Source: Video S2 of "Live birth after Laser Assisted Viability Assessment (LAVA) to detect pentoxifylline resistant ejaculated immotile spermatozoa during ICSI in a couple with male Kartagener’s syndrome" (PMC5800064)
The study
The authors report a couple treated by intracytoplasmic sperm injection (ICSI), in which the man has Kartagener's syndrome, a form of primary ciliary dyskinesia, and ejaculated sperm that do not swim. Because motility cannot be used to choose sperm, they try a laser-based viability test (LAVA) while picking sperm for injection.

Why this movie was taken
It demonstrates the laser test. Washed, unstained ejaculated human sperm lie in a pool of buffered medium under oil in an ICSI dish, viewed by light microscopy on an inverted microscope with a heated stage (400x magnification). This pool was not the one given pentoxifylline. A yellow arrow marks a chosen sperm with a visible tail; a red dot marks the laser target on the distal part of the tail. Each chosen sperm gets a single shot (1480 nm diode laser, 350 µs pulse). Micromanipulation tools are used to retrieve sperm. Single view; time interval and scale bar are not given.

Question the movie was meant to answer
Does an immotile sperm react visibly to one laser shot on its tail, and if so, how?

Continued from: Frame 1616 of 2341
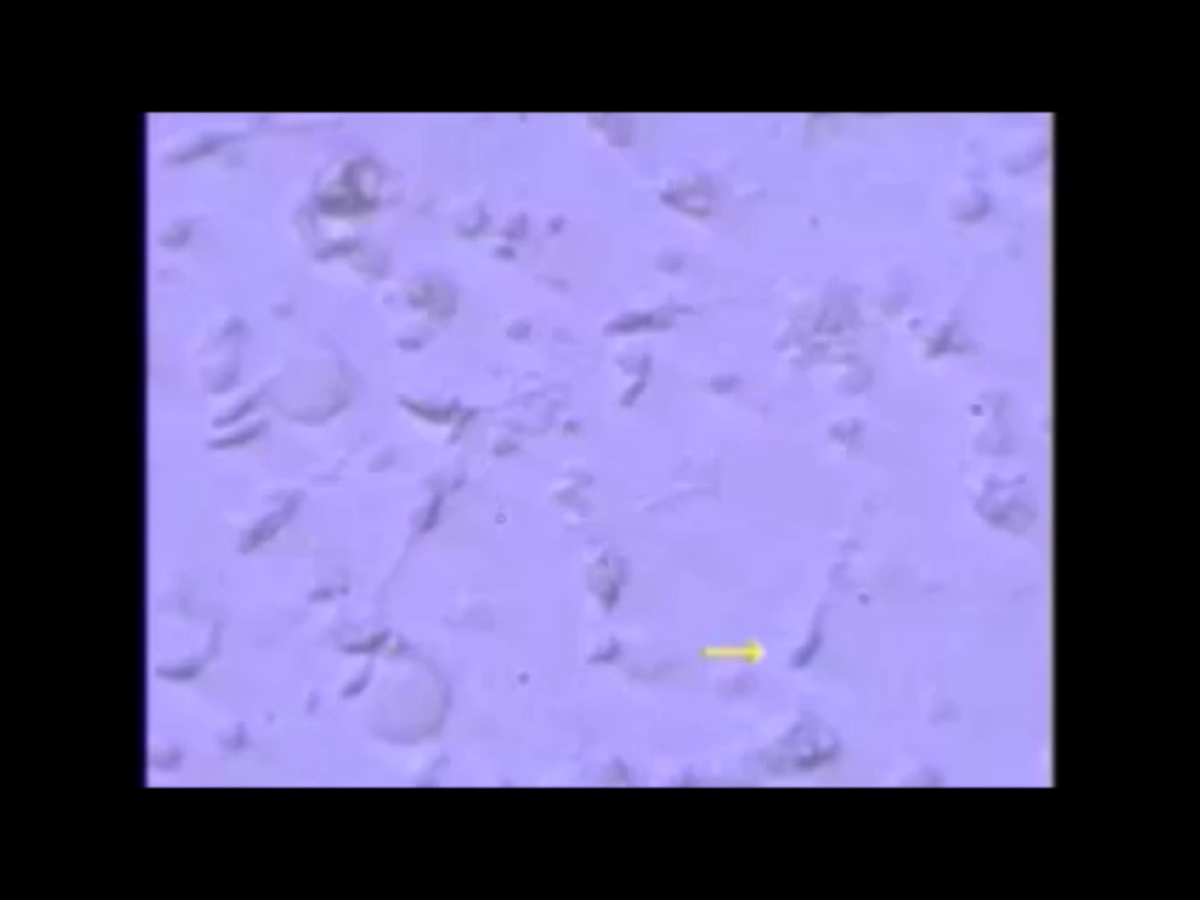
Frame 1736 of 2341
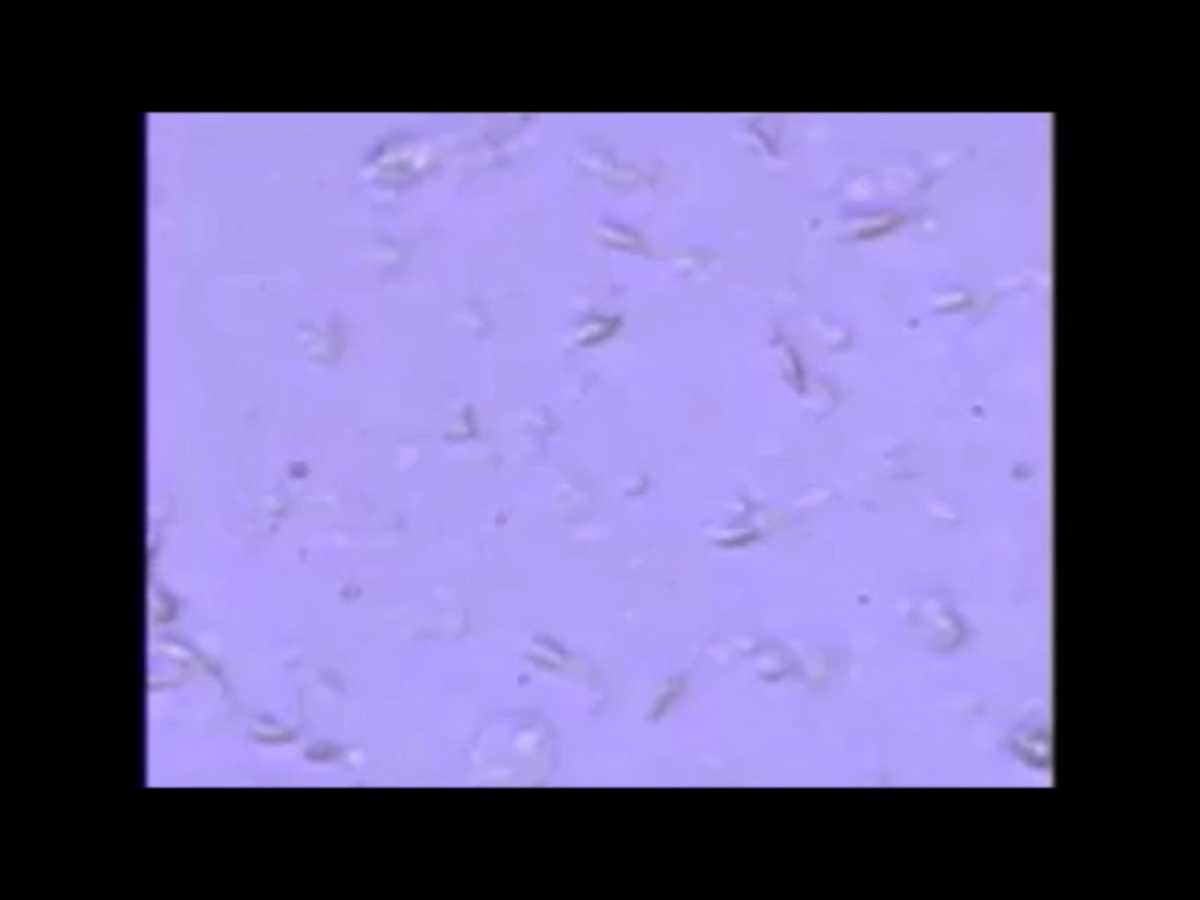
The tested sperm swings when its tail is targeted and is then drawn slowly toward that tail, moderate-to-weak support for viability. It is still until the target appears on the tail, beyond the small bodies lying along it and away from the DNA. In that view and the next the cell pivots abruptly and the steep tail swings to a flatter angle. A slower pull follows over some thirty frames, bringing the head most of a head length tailward, after which the cell holds nearly still. Surrounding cells and even nearby tails stay in place, which argues against bulk flow.

The quick swing fits the sudden starts of earlier sperm, while the slow second step resembles the gradual looping seen in the first clear responder. A curl in the faint distal tail, from water and ions entering or residual dynein, could haul the cell along. The tail stays long and fairly straight where it can be seen, so slow elastic recoil of a tail stuck at its far end, or loosened attachment, would look similar.

The movie has now moved to a sparser field, where no sperm is marked and tails are too faint to judge any response.

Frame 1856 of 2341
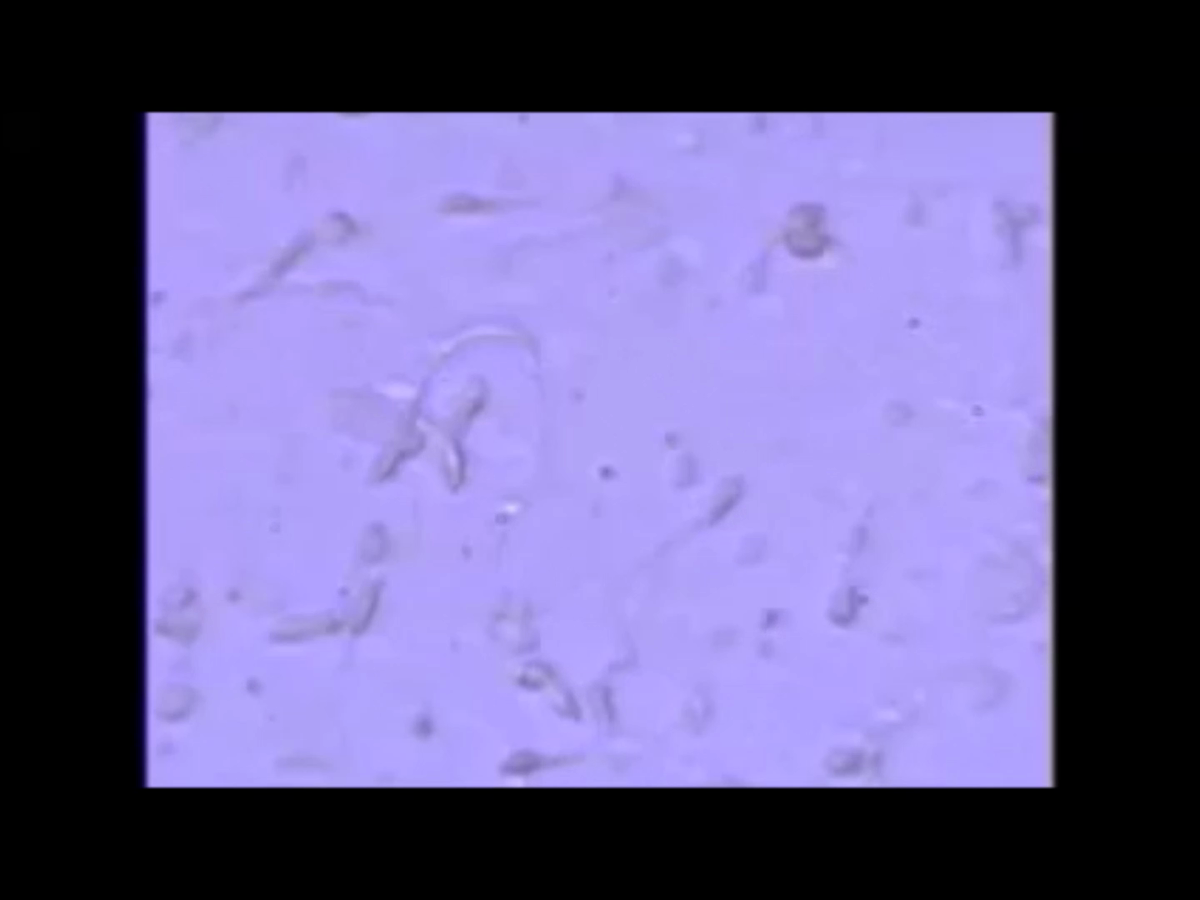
The tested sperm is pulled a short way toward its targeted tail and pivots, moderate-to-weak support for viability. It holds still, its tail running straight and obliquely to a round cell, and is still unmoved when the target appears on the distal tail, beside that cell and far from the DNA. Four frames later the head has begun to slide tailward, and within about twenty it has moved roughly two-thirds of a head length in all and turned steeper, then it holds. The small round body that touched the head stays behind and nearby sperm keep their places, so bulk flow is unlikely.

Water and ions entering heated membrane, or residual dynein, could curl the distal tail and pull the head. A faint wavy strand appears near the tail afterward and could be part of such a bend, but the main tail stays traceable, so recoil remains possible.

In the new field, still unmarked, one sperm's tail already arches widely. Only a change from each cell's own baseline can therefore count as a response.

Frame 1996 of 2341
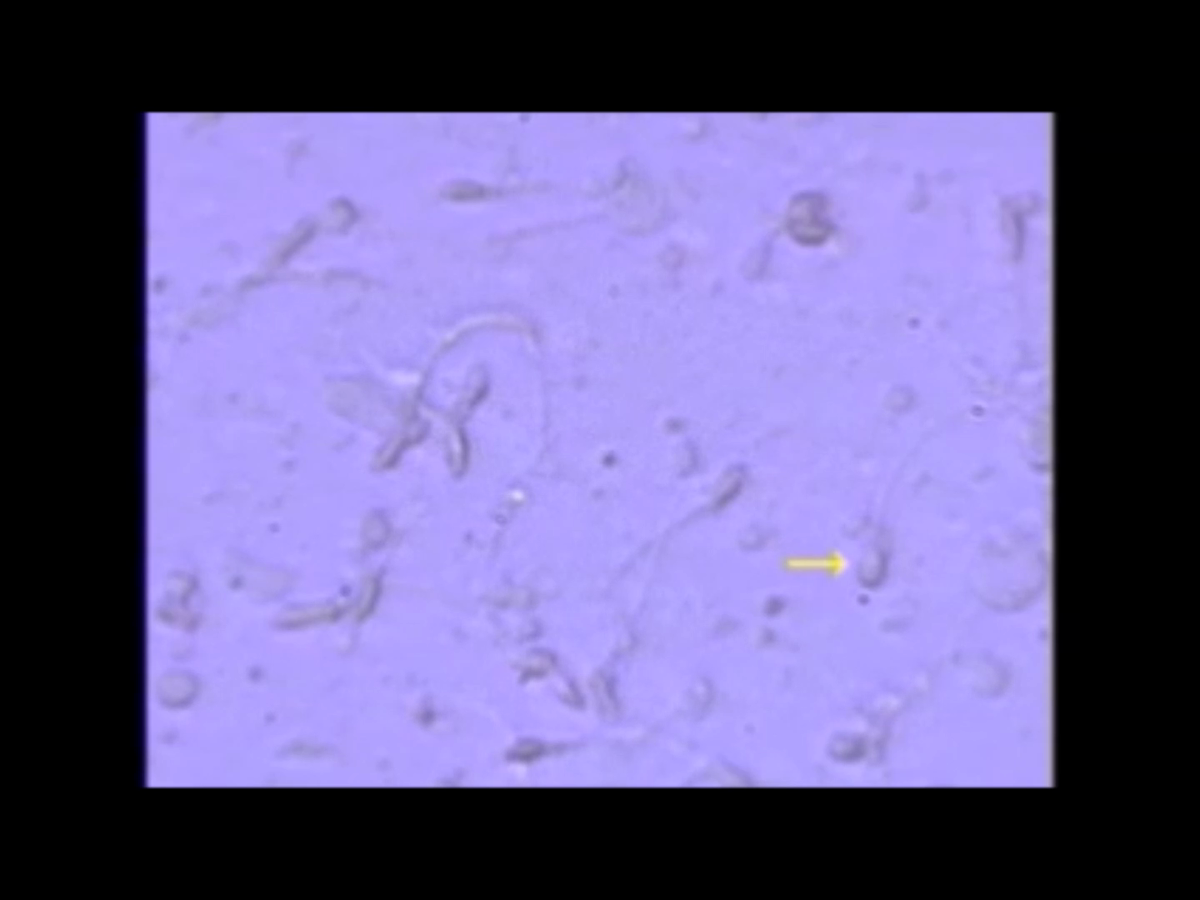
The tested sperm is drawn about one head length toward its tail and then stays there, moderate support for viability. After a slight early tailward creep, the head shifts quickly near the middle of the interval. A speck that touched its side is left behind just beyond its tip, while the small body next to the tail base hardly moves, so the head closes on it. Nearby sperm keep their positions after an early shift of the whole field, which argues against bulk flow.

The tail is traceable afterward as a long, shallow arc leading away, without a coil. A curl beyond that faint stretch could be hauling the cell, through water and ions entering or residual dynein, but recoil of a tail stuck at its far end would fit too. No target or shot is seen, so timing cannot decide between these.

The unmarked sperm whose tail already arched widely keeps that shape throughout, so a curved tail can be a stable resting form here.

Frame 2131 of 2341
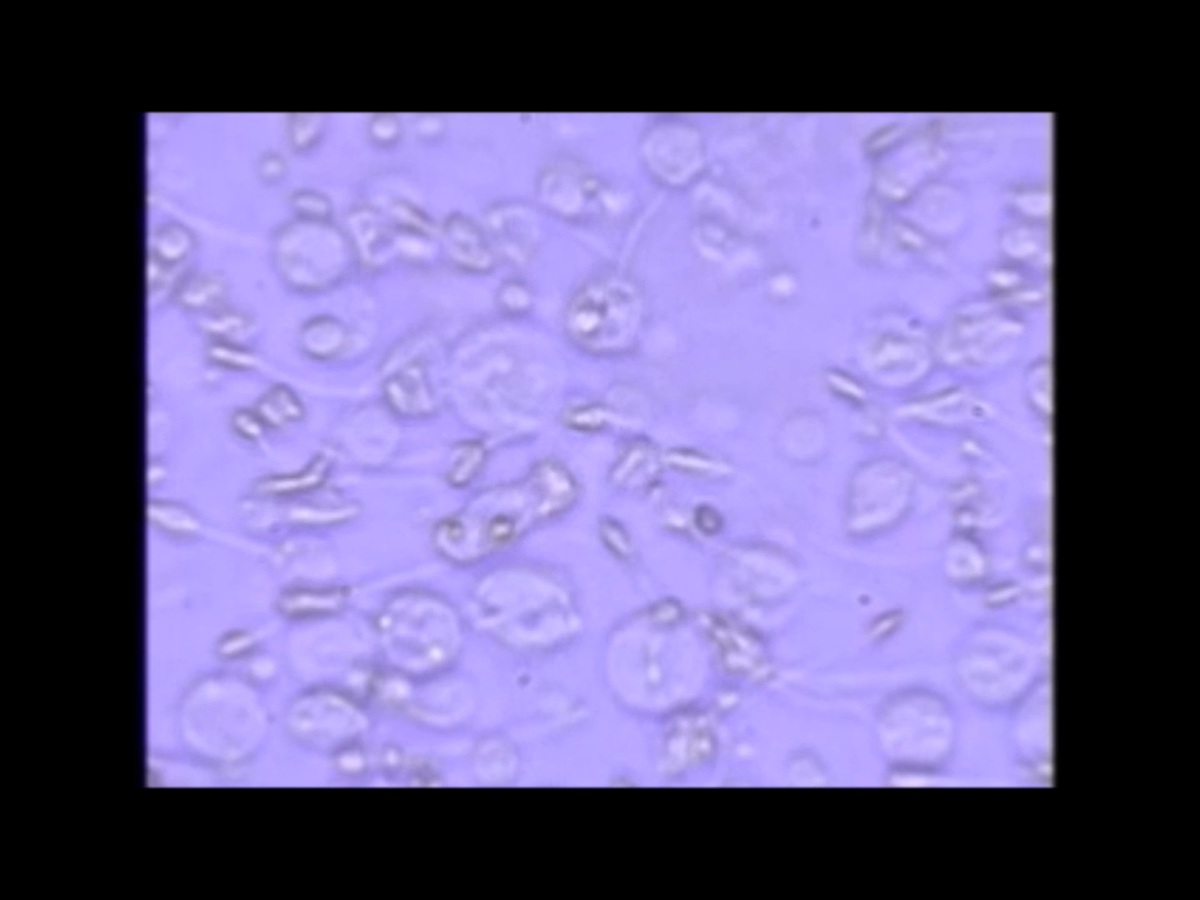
The newly tested sperm is drawn quickly toward its own tail as the laser targets it, and then holds there, moderate support for viability. This is another crowded field. The cell lies still in an open gap with its tail running obliquely toward other cells and tails. The target appears on the distal tail, beside a large angular cell and away from the DNA, and in the same view the head has already started. Within about twelve frames it has moved one and a half head lengths tailward, among the largest pulls so far, and afterward it changes little.

The round cells beside it and the many unmarked sperm stay put, which argues strongly against bulk flow and shows that untested cells here do not shift spontaneously over this time.

Water and ions entering a heated tail, or residual dynein, could bend its distal part and reel the head in. The tail near the head remains extended, and a curved strand beyond it could be its continuation or a neighbour's tail, so no coil is confirmed. Recoil of a tail caught among those cells remains possible.

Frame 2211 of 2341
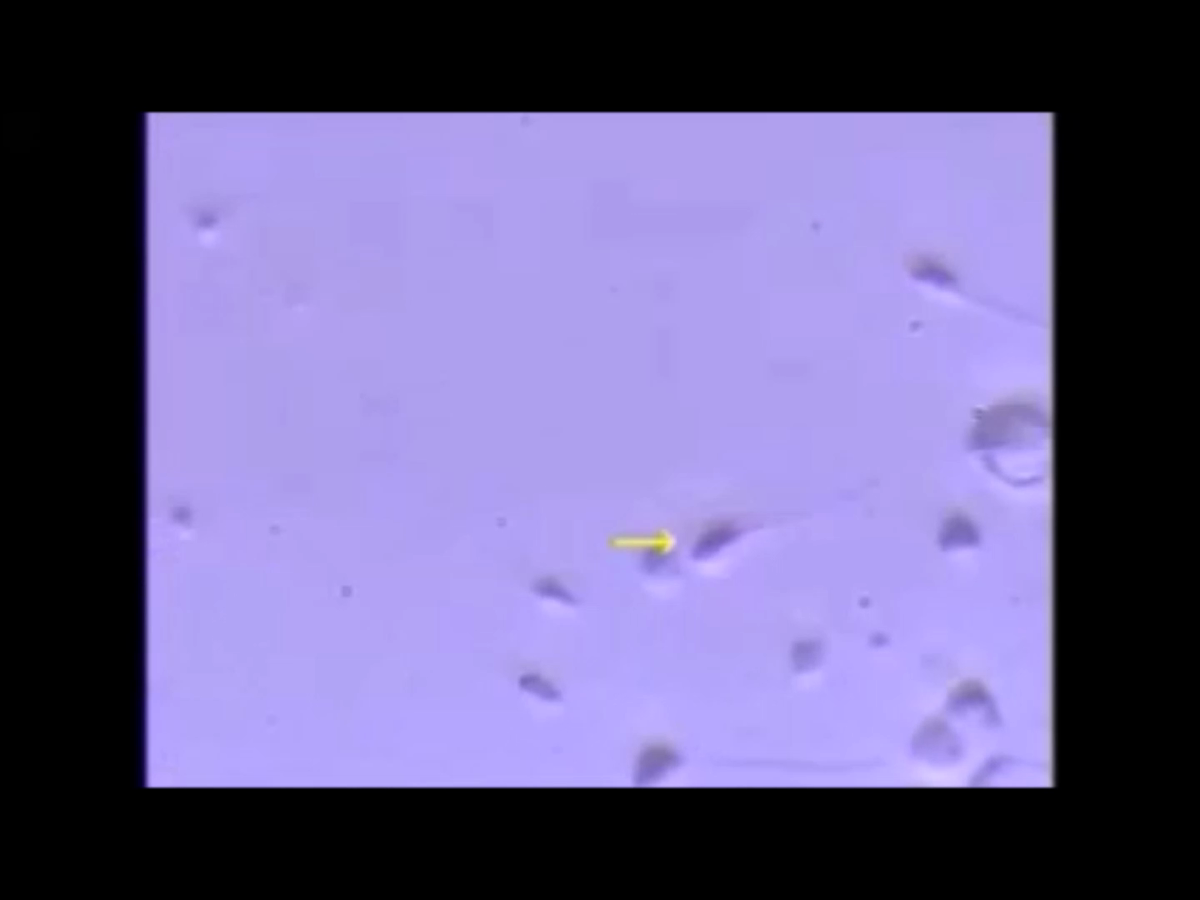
The tested sperm, in a new crowded field, is drawn about two-thirds of a head length along its own tail and turns steeper, which is moderate support for viability. Its tail first runs obliquely and nearly straight past a neighbouring cell, and the cell is still. A trace of the target appears there, well away from the DNA, and by then the head has already begun to move tailward. The remaining travel follows within about eight frames and the cell then settles, with the tail displaced from the targeted spot.

The surrounding cells stay in place, arguing against bulk flow. A heated tail bending distally as water and ions enter, or through residual dynein, could haul the head in. The tail remains traceable as a long, gentle curve running toward a clump of cells, though, so no coil is confirmed. Recoil of a tail caught in that clump would look similar.

A different sperm is now arrowed in a sparse field, probably at baseline. Its faint tail runs away from the head without a visible curl, in the direction of a large round cell.

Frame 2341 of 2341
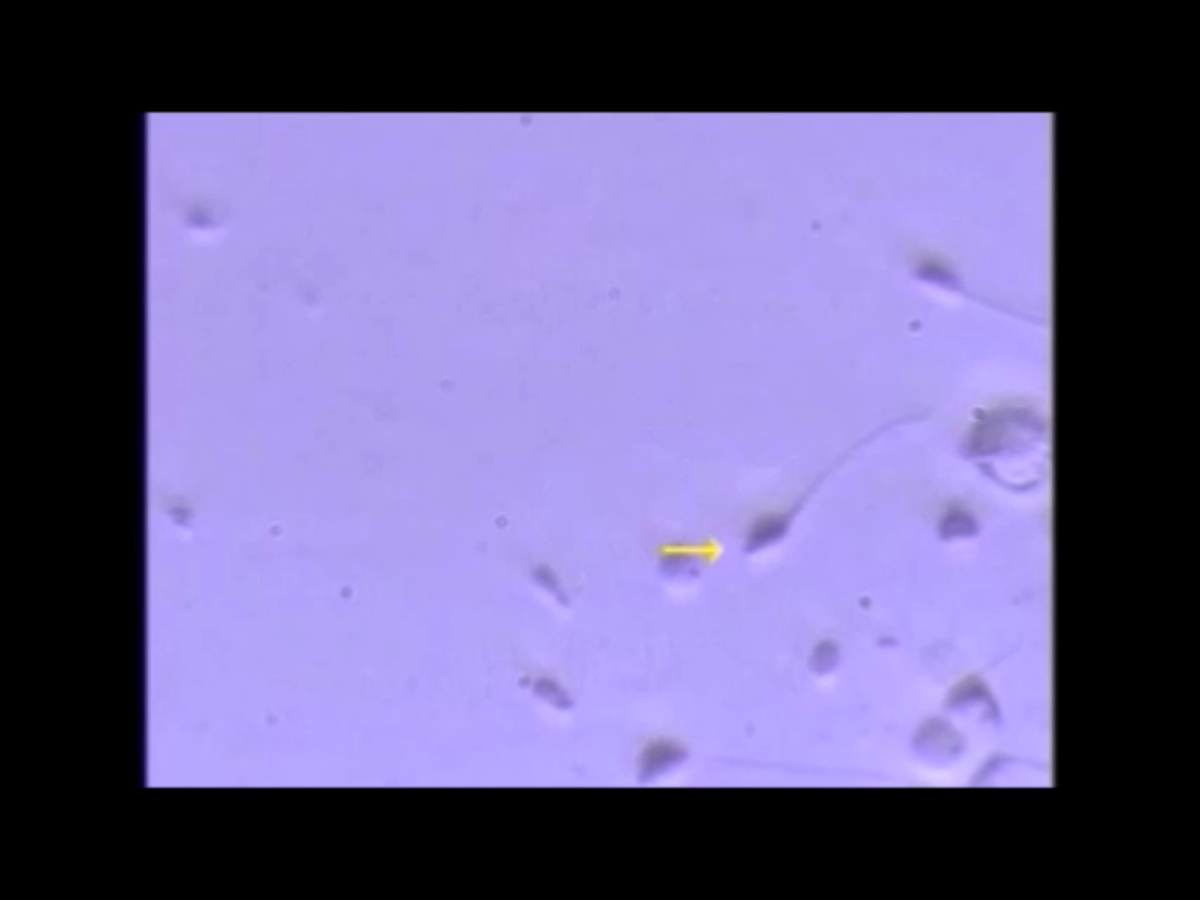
The last sperm answers with its tail: once the laser targets it, the nearly straight, gently curved tail bows into a broad arch, one of the clearest tail-shape changes since the first looped cell and good, though not conclusive, support for viability. The cell holds still until past the middle of the interval, when the target appears at the far end of the tail, at the edge of a large round cell. In that view the head is already moving, and within about eight frames it has shifted roughly one head length tailward and turned steeper. The arch persists to the end, so this is not a brief twitch. Larger neighbours stay put; the small body behind follows only slightly, and some small cells drift or turn slowly, so weak local flow contributes little.

Water and ions entering heated membrane, or residual dynein, could bend the tail this way. No coil is seen. Snagging is possible, because the tail initially reaches almost to the round cell, and a tail held there could arch as it recoils.

Across the movie, every sperm tested moves or bends, with variable strength and usually within a few frames of the target, but a proven dead control is still missing.

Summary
In this Kartagener's sample, sperm can be alive yet still because the tail's axoneme, probably its dynein arms, fails to generate swimming. The laser test instead asks whether a brief heat pulse changes the tail. The movie gives no time scale and joins 19 separate tests, so times are frame numbers. Untested sperm showed no obvious swimming, and tested ones lay still until the target mark appeared on the distal tail. Movement then usually began within about four frames. The clearest response followed the target at frame 285: the head was drawn one head length tailward within about eight frames, and the straight tail hooked and folded into a lasting distal loop over about ninety. Other sperm varied: heads were pulled up to about one and a half head lengths, or more in the test ending at 1213, and pivoted; one tail lost its straight outer half with little head movement (1537); the last bowed into a persistent arch (2281–2341). Most neighbours stayed put. Water and ions entering through heated membrane probably bend the tail; residual dynein activity or recoil of a tethered tail could contribute.

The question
Yes for a visible reaction, not for proof of life. All 19 chosen immotile sperm moved or changed tail shape. In 15 tests the target mark is seen (for example frames 89, 285, 657, 965, 1257, 1793 and 2281). In most of these the cell moves in that view or the next; the first cell starts about ten frames later, and the one at 657 tips gradually. Two more (1537, 2157) show only a faint trace of the mark, and in two (1145–1213, 1857–1997) no mark was found and movement was slower. The tail's own reaction ranges from a closed loop (285–406) through bowing or loss of its straight course (889, 1101, 1537, 2281) to a pull on the head with no resolved coil, the commonest result. No non-responder is shown. Curling after such a shot is the criterion used for living sperm elsewhere (PMC8507098), and in motile sperm shots to the end piece coiled 94% of tails whereas most shots to the principal piece changed nothing (PMC5703581), so where the pulse lands matters. Without viability staining or known dead sperm, the movie cannot show how a dead cell would react.

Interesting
First, the response often has a fast and a slow part: heads jump at the shot, while turning or looping continues for tens of frames. A distal tail that bends while stuck to the dish or its neighbours could pull the cell along. I am confident of the timing, much less of the cause. High-speed imaging of isolated viable and killed sperm, with osmolarity, calcium or dynein activity altered, could separate swelling, motor activity and recoil.

Second, at frame 785–789 an unmarked sperm some distance off began to pivot as the target showed, and a round cell near the target soon changed shape. The timing is clear; tangled tails, a local current or spreading heat could explain it. Shots placed deliberately beside a tail would show how much movement needs no hit at all.

Third, the frame 406 loop and frame 2341 arch persisted to the end of their clips. This suggests lasting tail change more than a twitch, with moderate confidence. Longer recordings with membrane-integrity dyes would show whether the tail recovers and whether the test harms the cell. The many round cells, leukocytes or shed immature germ cells, could be told apart by CD45 or peroxidase staining and germ-cell markers.

